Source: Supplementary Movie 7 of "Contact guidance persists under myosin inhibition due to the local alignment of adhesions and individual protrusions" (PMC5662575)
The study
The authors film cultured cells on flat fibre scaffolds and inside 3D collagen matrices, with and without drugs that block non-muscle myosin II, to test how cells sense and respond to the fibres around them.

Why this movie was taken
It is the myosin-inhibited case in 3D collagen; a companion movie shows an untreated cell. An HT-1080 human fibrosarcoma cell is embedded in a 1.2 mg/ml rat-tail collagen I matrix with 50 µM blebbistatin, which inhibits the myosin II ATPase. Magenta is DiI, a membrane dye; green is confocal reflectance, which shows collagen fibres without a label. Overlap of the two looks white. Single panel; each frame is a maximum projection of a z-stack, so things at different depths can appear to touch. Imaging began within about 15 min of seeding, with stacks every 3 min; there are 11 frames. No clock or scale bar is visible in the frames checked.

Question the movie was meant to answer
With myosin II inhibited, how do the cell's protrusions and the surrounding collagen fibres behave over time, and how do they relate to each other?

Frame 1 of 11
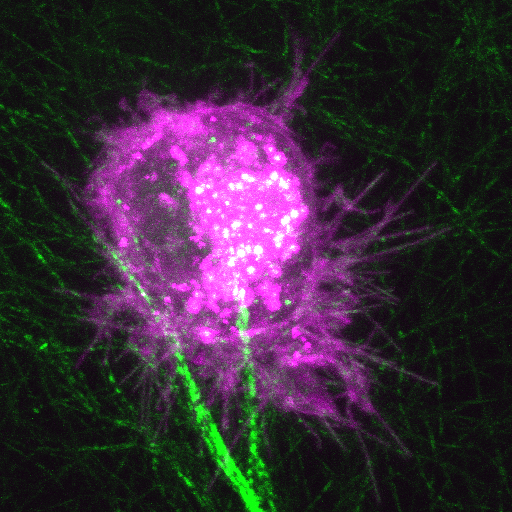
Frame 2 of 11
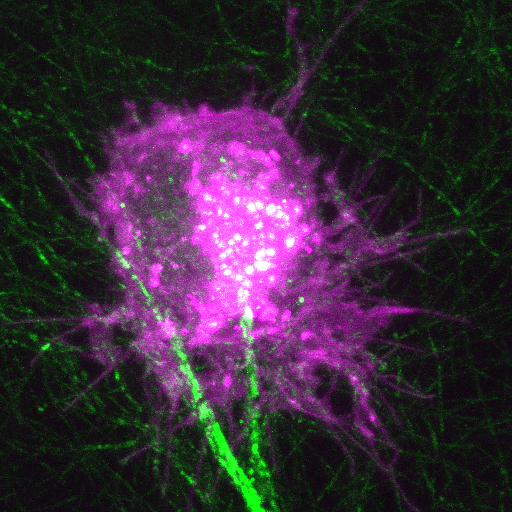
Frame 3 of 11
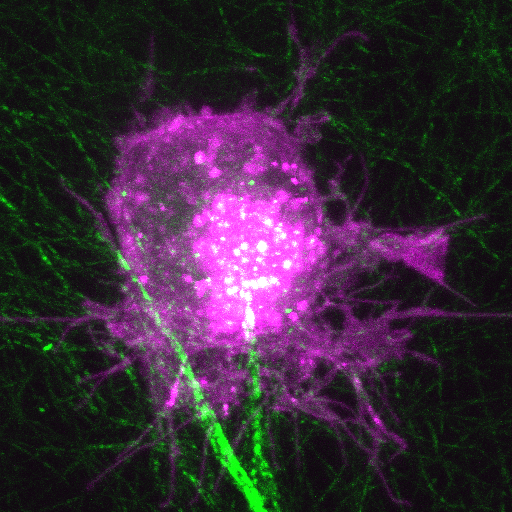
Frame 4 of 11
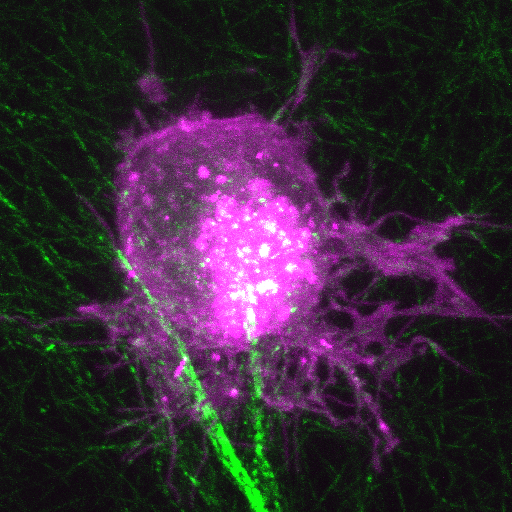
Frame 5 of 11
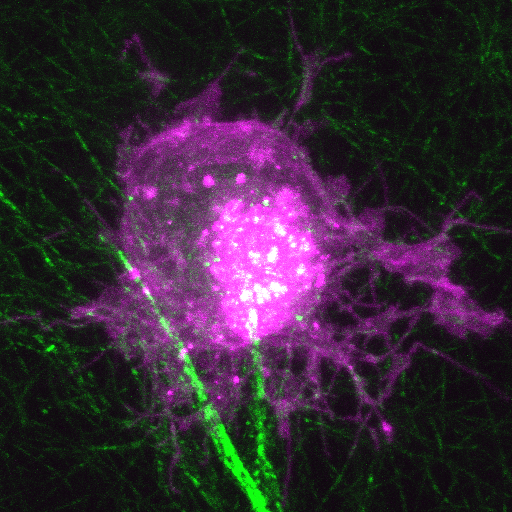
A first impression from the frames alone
The kinked fibre carries a bright node at the body edge and seems to continue across the cell body. Seen: a bright reflective node sits on or near this edge in most frames and moves inward more than the neighbouring thick bundle end. In several frames a dotted reflective line runs on from near the node, inside the outline and roughly parallel to the edge. Inference: the fibre may be draped over or under the cell, or may join a second fibre at the node, so the kink could arise from a fibre held along the body surface as the body withdraws, rather than from a pull at a single edge adhesion. This matters because the kink is the notes' best evidence of force. The dotted line could instead be unrelated vesicles or fibres at another depth.

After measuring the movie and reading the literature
Bright dot slides along a bowing collagen fibre
In one film of one myosin-blocked cancer cell, a thin collagen strand seems to continue across the withdrawing cell edge and bows about 0.8 µm towards the cell, while the bright dot near its bend moves independently and so is unlikely to be a fixed joint between two fibres.

The question was whether a kinked collagen fibre beside a myosin-inhibited HT-1080 cell is pulled at one edge adhesion, or is a longer fibre lying along the body with a bright node marking a junction. Everything below is one strand and one node in one cell; depth, attachment and force are untested, because they need raw stacks, adhesion labels or a release experiment.

The objects are real. A round reflective spot is found in 11 of 11 frames and a forked dash lies inside the outline throughout. But the spot is near the edge in only 8 of 11: in frames 1-2 it is about 30 px inside, and the margin retreats to it. In those frames a faint line runs inside the outline from the outer fibre past the spot towards the dash, so the limb exposed later already overlapped the cell in projection.

The shape fits one strand. An automatic trace with the node masked gives a sag towards the cell growing from about 3 to 12 px (about 0.8 µm), while the ends approach from 94 to 88 px and path length stays at 94-97 px in 11 of 11 frames. Against this, hand-set points show the path falling to 92 px late, the trace crosses a dark gap in frames 8-11, and of two ridge tests the first was marginal and the second favourable with a null that leans its way. Continuity is likely (70%), not shown.

The junction idea fails. From frame 3 the spot approaches the dash by 26 px and leaves the outer fibre by about 19 px, whereas a fixed spot nearby stays with the bundle. It also jumps back by about 12 px between frames 2 and 3, lies beside the limb in frames 3-4, and carries no extra membrane dye. A granule, a surface particle or a travelling highlight would fit; which one is untested. This meets the first reader's refuting condition that the dotted line moves independently of the node.

What bends the strand is open. It bows towards the cell, so the body does not simply push it outward; inward pull or buckling would both work. The matrix above the cell moves towards it by 9-13 px, but the untreated film has a comparable field, and gelation continued during imaging.

The paper does not mention it; Fig. 7b shows the strand unmarked. Single-fibre displacement by cells is known. The useful result is a caution: the node should not be taken as the point of force, and this kink alone is weak evidence of a single adhesive pull.

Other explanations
1. Two fibres joined at the node. Against: node moves 19-26 px relative to both sides in opposite senses. About 10%.
2. Fibre ends at the edge; the dash is another fibre at another depth moving with the matrix. For: dash follows the bundle, dark gap in frames 8-11, marginal first ridge test. Against: line inside the outline in frames 1-2, second ridge test, near-constant path. About 25%.
3. The dash is vesicles. Against: elongated, forked, recognisable in all frames and nearly still relative to the bundle. About 5%.
4. One adhesion at the node pulls the fibre. Against: the node slides off the limb tip. A single pull site elsewhere stays possible, about 20%.
5. Gel settling or continuing gelation brings the ends together and the strand buckles. For: the matrix above the cell moves down 10-14 px and the control film has a comparable field (upper half 4.5-9.2 px inward, against 9.1-12.8 px here). Against: only slightly larger near this cell (12.8 falling to 9.1-9.5) and not near the control cell (4.5 nearest, 3 points). Cannot be excluded; about 35% as the main cause.
6. Image artefact. No repeated frames, drift measured. Saturation makes node brightness unusable.

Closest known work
Nearest opened: PMC2764386 (passages). Fibroblasts in collagen seen by reflection; protrusive activity displaces single fibres, on average 1.27 µm over 1 h in one example. It cites work on cells bending collagen fibrils (Lee and Loeser 1999) and fibre transport (Meshel 2005), neither opened. Same: a cell-associated displacement of single fibres of about a micrometre. Left as new: only this strand at a receding margin under blebbistatin, with a spot moving along it, one event.
PMC9098560 (passages): cancer cells push and pull collagen fibres in 3D; same kind of matrix movement, no such strand in the passages read.
PMC8956187 (passages): HT-1080 cells align collagen; no bent strand at a retracting margin in the passages read.
PMC10497540 (abstract only): protrusions coil round fibres, the reverse geometry.
Weak reflectance of steep fibres was searched for without a source; it is only a possible reason for the gap.

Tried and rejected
Node as fixed junction: rejected by opposite distance changes. Node as a DiI-rich vesicle: no magenta enrichment. Dash as drifting vesicles: follows the bundle. First ridge test: marginal; second with node masked: favourable but with a biased null. Hand-set path length: drifts down late, automatic trace steadier. Matrix displacement as proof of cell pull: rejected, since the control has a comparable field. Spot search in Movies 6 and 7: the detector followed the node for 9 frames, so it finds a visible case, and no spot like it elsewhere.

